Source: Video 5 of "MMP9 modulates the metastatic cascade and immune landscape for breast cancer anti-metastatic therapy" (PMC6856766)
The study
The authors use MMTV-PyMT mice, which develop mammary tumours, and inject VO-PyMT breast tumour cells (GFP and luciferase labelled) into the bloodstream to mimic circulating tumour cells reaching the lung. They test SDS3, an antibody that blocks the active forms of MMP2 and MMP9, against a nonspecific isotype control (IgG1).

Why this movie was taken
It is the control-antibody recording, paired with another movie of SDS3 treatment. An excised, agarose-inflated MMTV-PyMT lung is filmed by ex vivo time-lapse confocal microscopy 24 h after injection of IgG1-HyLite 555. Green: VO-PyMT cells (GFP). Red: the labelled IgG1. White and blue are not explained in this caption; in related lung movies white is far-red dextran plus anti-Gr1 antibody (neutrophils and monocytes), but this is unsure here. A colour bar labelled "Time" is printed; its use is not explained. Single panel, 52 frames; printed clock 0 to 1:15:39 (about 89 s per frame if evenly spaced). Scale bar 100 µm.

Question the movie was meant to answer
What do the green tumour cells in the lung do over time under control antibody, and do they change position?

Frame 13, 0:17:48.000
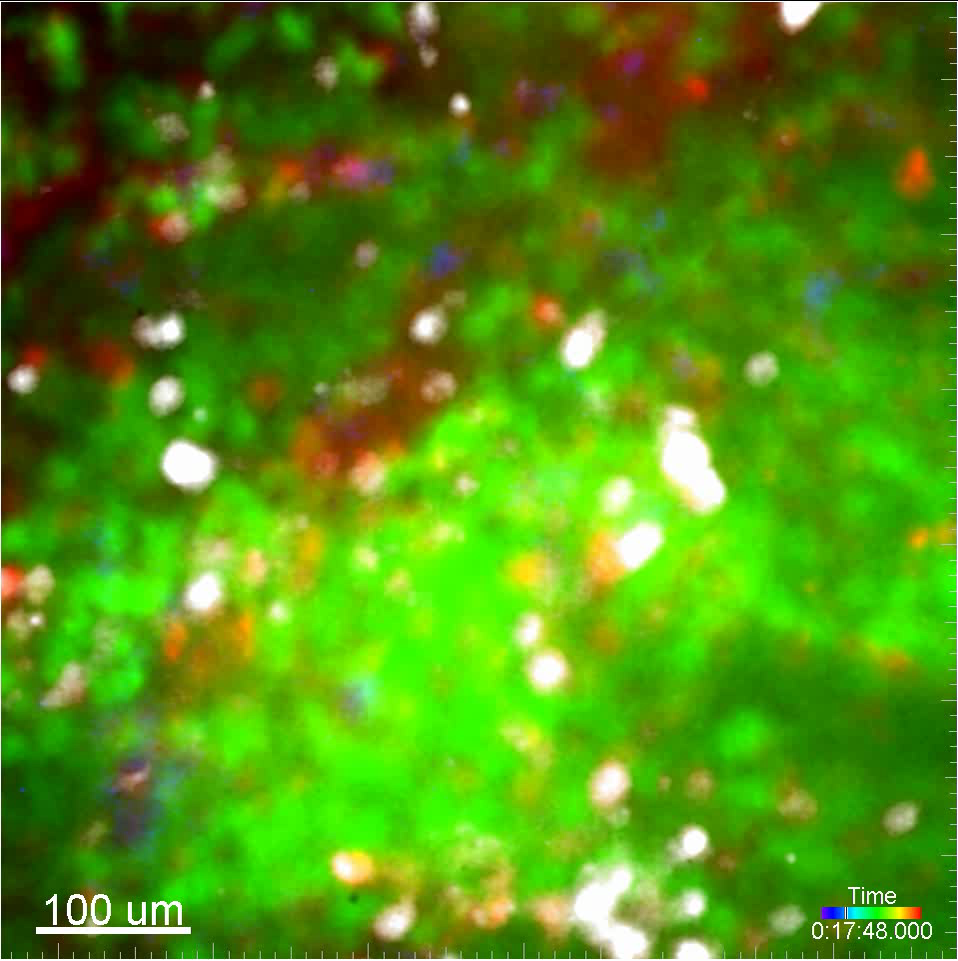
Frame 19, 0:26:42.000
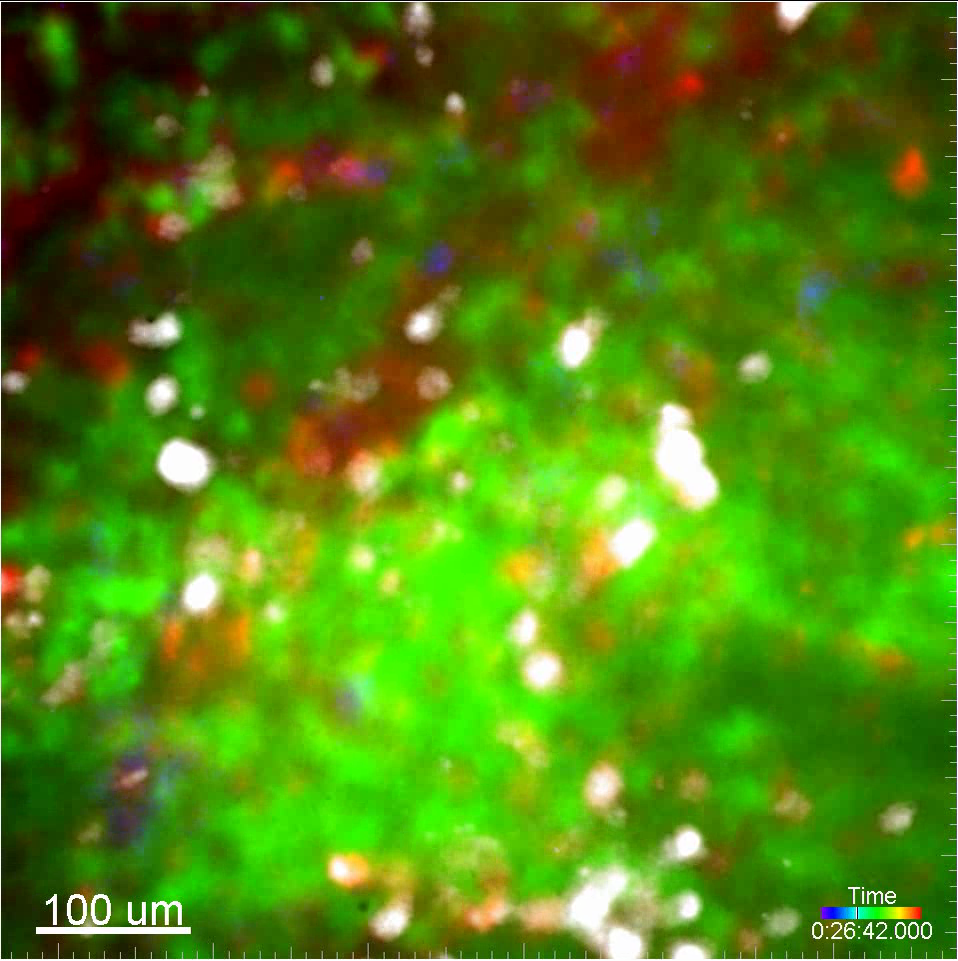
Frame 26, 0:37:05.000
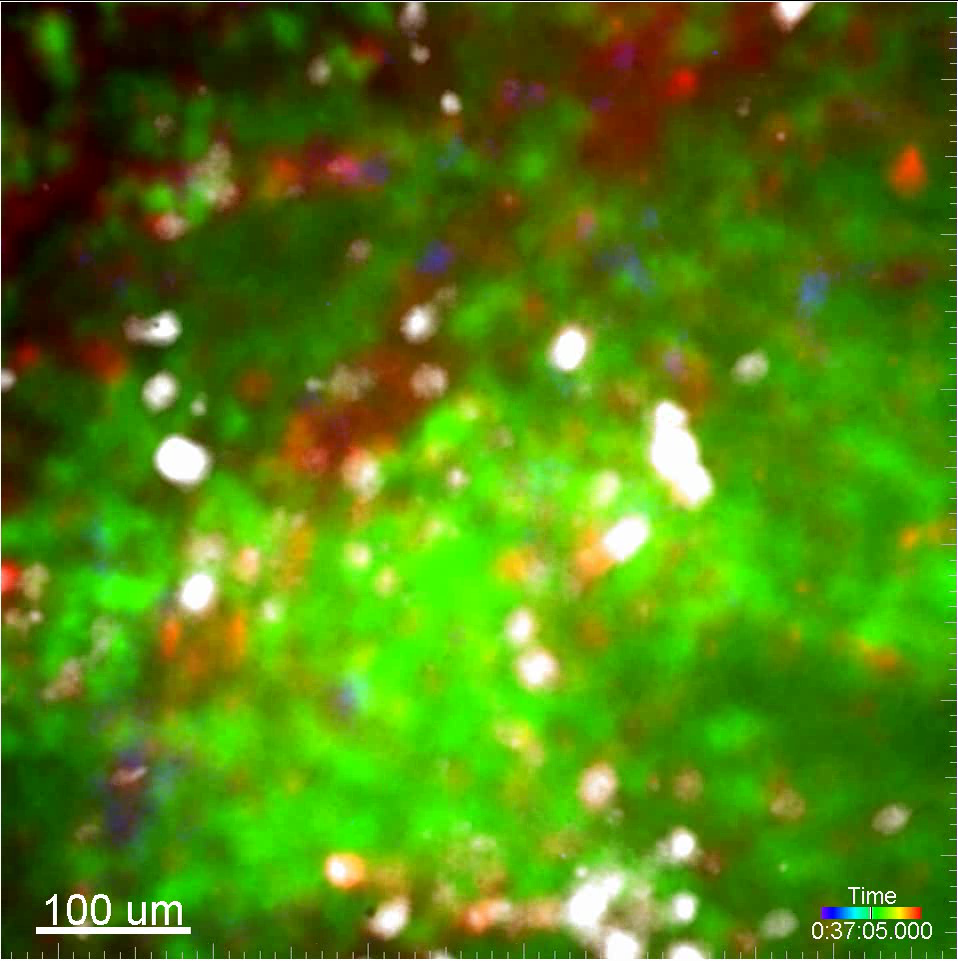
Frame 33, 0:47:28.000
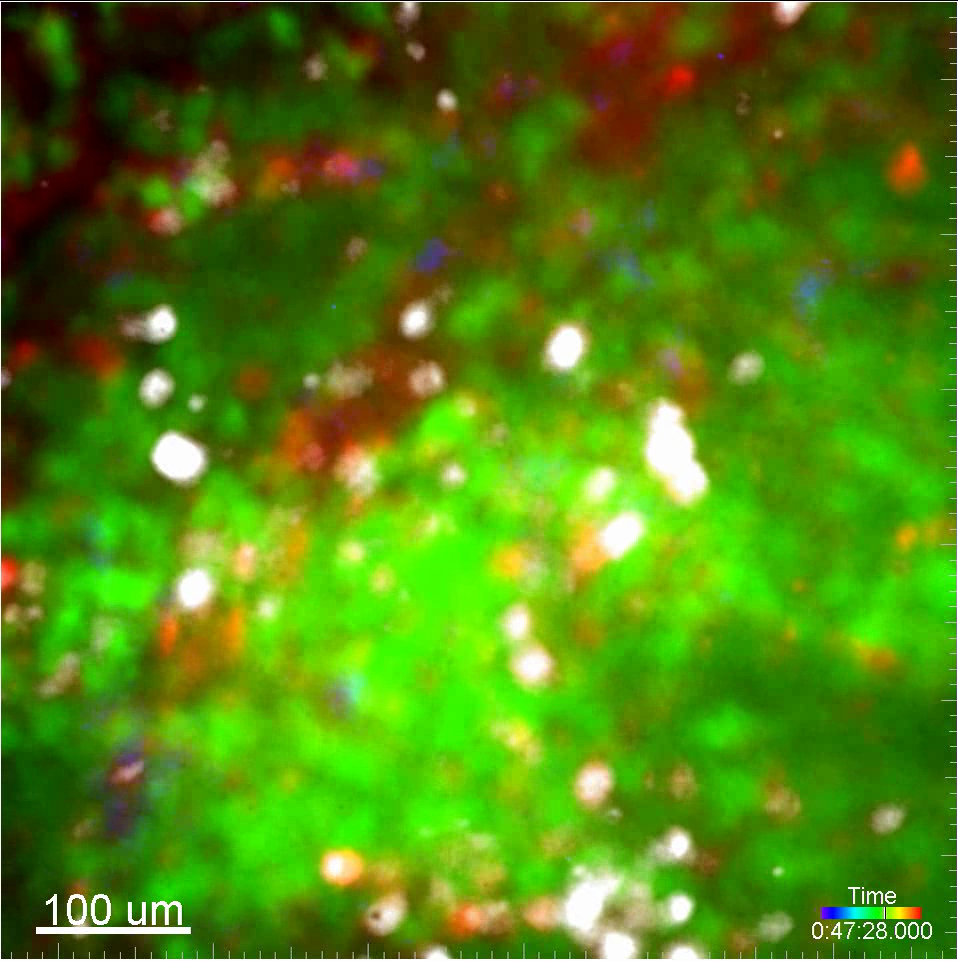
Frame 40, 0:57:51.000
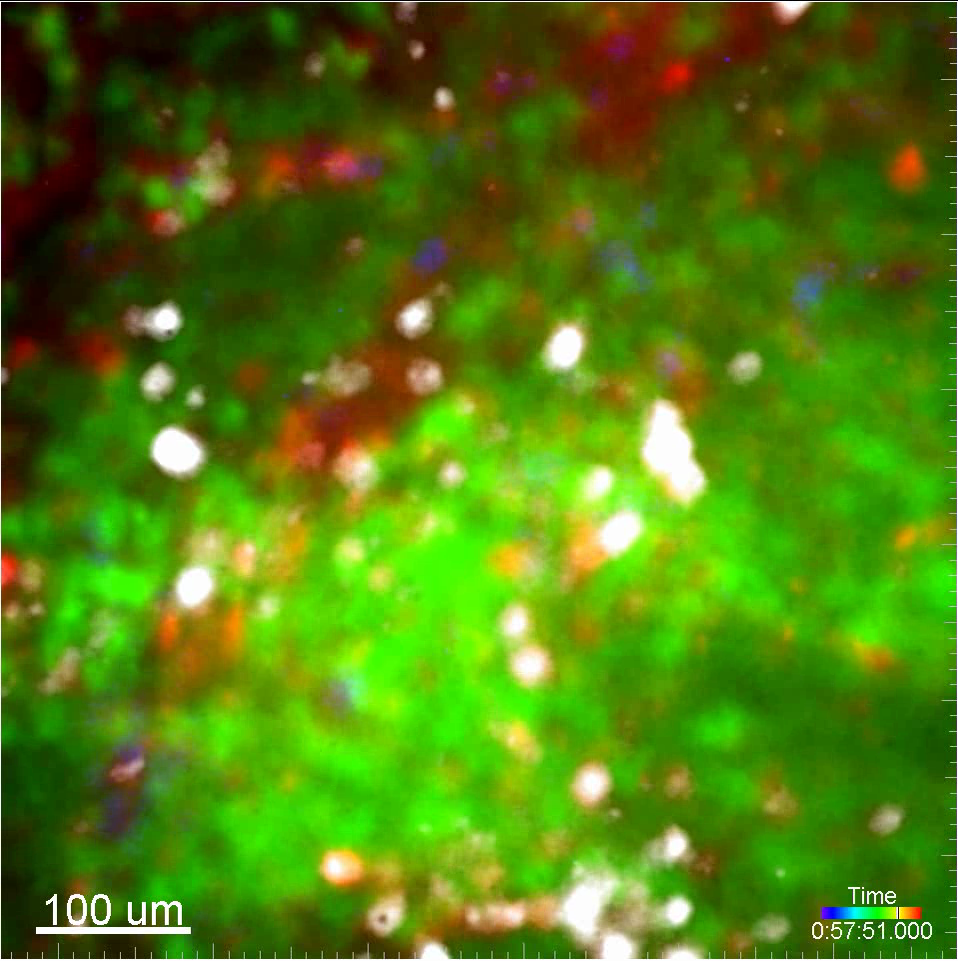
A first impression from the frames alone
An IgG1-positive body and a GFP-positive body move in tandem at matched speed. Seen in the full sequence and noted: the IgG1-positive body leads, the fainter GFP-positive one trails by about 20 µm, and both advance at roughly 11 µm per minute. The leader stops at the two-lobed body. Inference: shared slow flow, a phagocyte followed by a tumour cell, or one host cell carrying antibody at the front and swallowed GFP behind. The speed is lower than in the first passage, so the lane does not behave like a steady pipe.

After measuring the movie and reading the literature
Antibody-bearing and tumour-green bodies share one lung lane
In one filmed mouse lung, an antibody-bearing body and a tumour-green body moved along one path about 24 µm apart for three frames, then the red one stalled and the green one passed it, so they behave as two separate bodies; what moves them is not settled.

What is not tested comes first: nothing in this movie marks a vessel, a membrane, a cell type or depth, so the cause of the movement is inferred.

Both bodies are real and both travel. After correction of stage drift, each makes a continuous oblique line in its own channel, well above noise, while the white bodies beside them stay within 3 µm.

The tandem is one pair in one movie, and lasts 3 of the 5 stated frames. At frames 27 to 29 green trails red by 24.0, 24.4 and 24.8 µm, and both move at 11 to 12 µm/min, as the first reader said. At frames 30 and 31 the red body almost stops beside the two-lobed body. Green continues at 13-14 µm/min round its outer side and is ahead by frame 31. 'Matched speed' is therefore wrong for the last two frames. The reversal of order speaks against a single host cell with antibody in front and GFP behind, and colour bleed-through or sequential capture cannot easily produce it. Passing at another depth remains possible.

A red leader is not needed. Of three green passages tracked in this lane, one (frames 21-23, 26-29 µm/min) had no red leader, one follows the red closely, and one (frames 32-36) comes later. This argues against towing.

Carriage by uneven fluid movement is my first choice, at about 45%. It rests on the common lane and direction, the speed of the first passage and faster steps in all four bodies at frames 35-36, where two links are weak. Against it, red and green change speed together in only 3 of 8 changes, and their step correlation nearly vanishes without that last interval. Independent crawling is a close rival at about 37%; lung patrolling monocytes crawl at about 10 µm/min.

In the SDS3 movie the detector found no directed movers at the usable threshold, though it recovered five of five planted ones. At a lower threshold weak green motion is not excluded. One field per arm says nothing about treatment.

The paper reads green movement here as tumour-cell migration, with arrows in Fig 5F, and I found no mention of the red body or the shared lane. Fig 3C shows SDS3 uptake by monocytes and macrophages, which makes a phagocyte a reasonable but unproven identity. The nearest opened paper shows leukocytes with tumour material and cancer cells carried in lung lymphatics. What is left as new is small: one short tandem and one overtaking. A vessel marker and a fixed-lung control would decide between carriage and crawling.

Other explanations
1. Separate active crawling along one track, by leukocytes with or without GFP debris: about 37%. For: speed range, pauses, independent step changes (5 of 8 opposite), going round the obstacle. Against: G0 speed, common direction.
2. Phagocyte leading or towing a tumour cell: about 7%. Against: green passes when red stops; G0 has no red leader. Only one pair, so brief guidance at f27-29 is not excluded.
3. One cell with antibody in front and swallowed GFP behind: about 4%. Against: separate peaks 24 µm apart, little of the other colour at either in the clean frames, then reversed order. A rotation of one large cell is unlikely as G1 goes on beyond it.
4. One double-labelled body split by sequential channel capture: about 2%. The 24.8 µm gap at f29 exceeds the 21-22 µm moved in that frame interval, and red stands still while green moves.
5. Drift, focus, bleed-through or a swap of green objects at different depths: about 5%. Landmarks are still and channels move independently; depth cannot be checked, so passing could be at another level of the lung.

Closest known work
Nearest: PMC11837973 (opened): live lung lymphatics carry leukocytes, about two thirds holding cancer-cell material, and also cancer cells; in inflamed lungs some leukocytes roll or stick. Same: tumour-derived and immune bodies in one conduit, with snagging. Differs: identified lymphatics, living ventilated lung, 25-500 µm/s in inflamed lung. Left as new: one red-green pair in an excised lung, tandem for 3 frames and then overtaking, at about 11-14 µm/min; conduit unidentified.
PMC8485030 (opened): patrolling monocytes crawl in lung capillaries at about 10 µm/min, slower near tumour cells. Same speed range; no tandem in the passages read.
PMC8811052 (opened): lung tumour cells largely immobile in vivo; differs from the fast green bodies.
PMC6856766 (source, opened): antibody uptake by myeloid cells and green 'migration', not the two together.
PMC8234170 (abstract only): tumour-cell streaming on collagen fibres; not lung.

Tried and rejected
Shared pulse: looked convincing at f28-29 and f35-36, but over all intervals red and G1 agree in only 3 of 8 speed changes (correlation about 0.4, about 0.1 without f35-36; from a check steps), and G1 slows while G2 speeds up at f34-35. Claim lowered.
Search for more tandems: strict linker gave 5 red tracks (shuffled mean 0.9, max 3) and 9 green (4.2, max 8) in the main movie, 0 in Video 6; looser linker gave main red 59 (max 46) and green 37 (max 24). Single automatic tracks are therefore often chance; only the lane was checked by eye. Video 6 at a lower threshold: red at its null (12, max 14), green slightly above (27, max 22), so weak green motion there is not excluded. A check returned nothing. 
The first step of G0 in a check (f20-21) joins two different objects and is not used. A second red-green pair (R3 then G1 after f36) was not established. PMC5358772 was an unrelated paper. Headley 2016 and the imaging protocol could not be read.

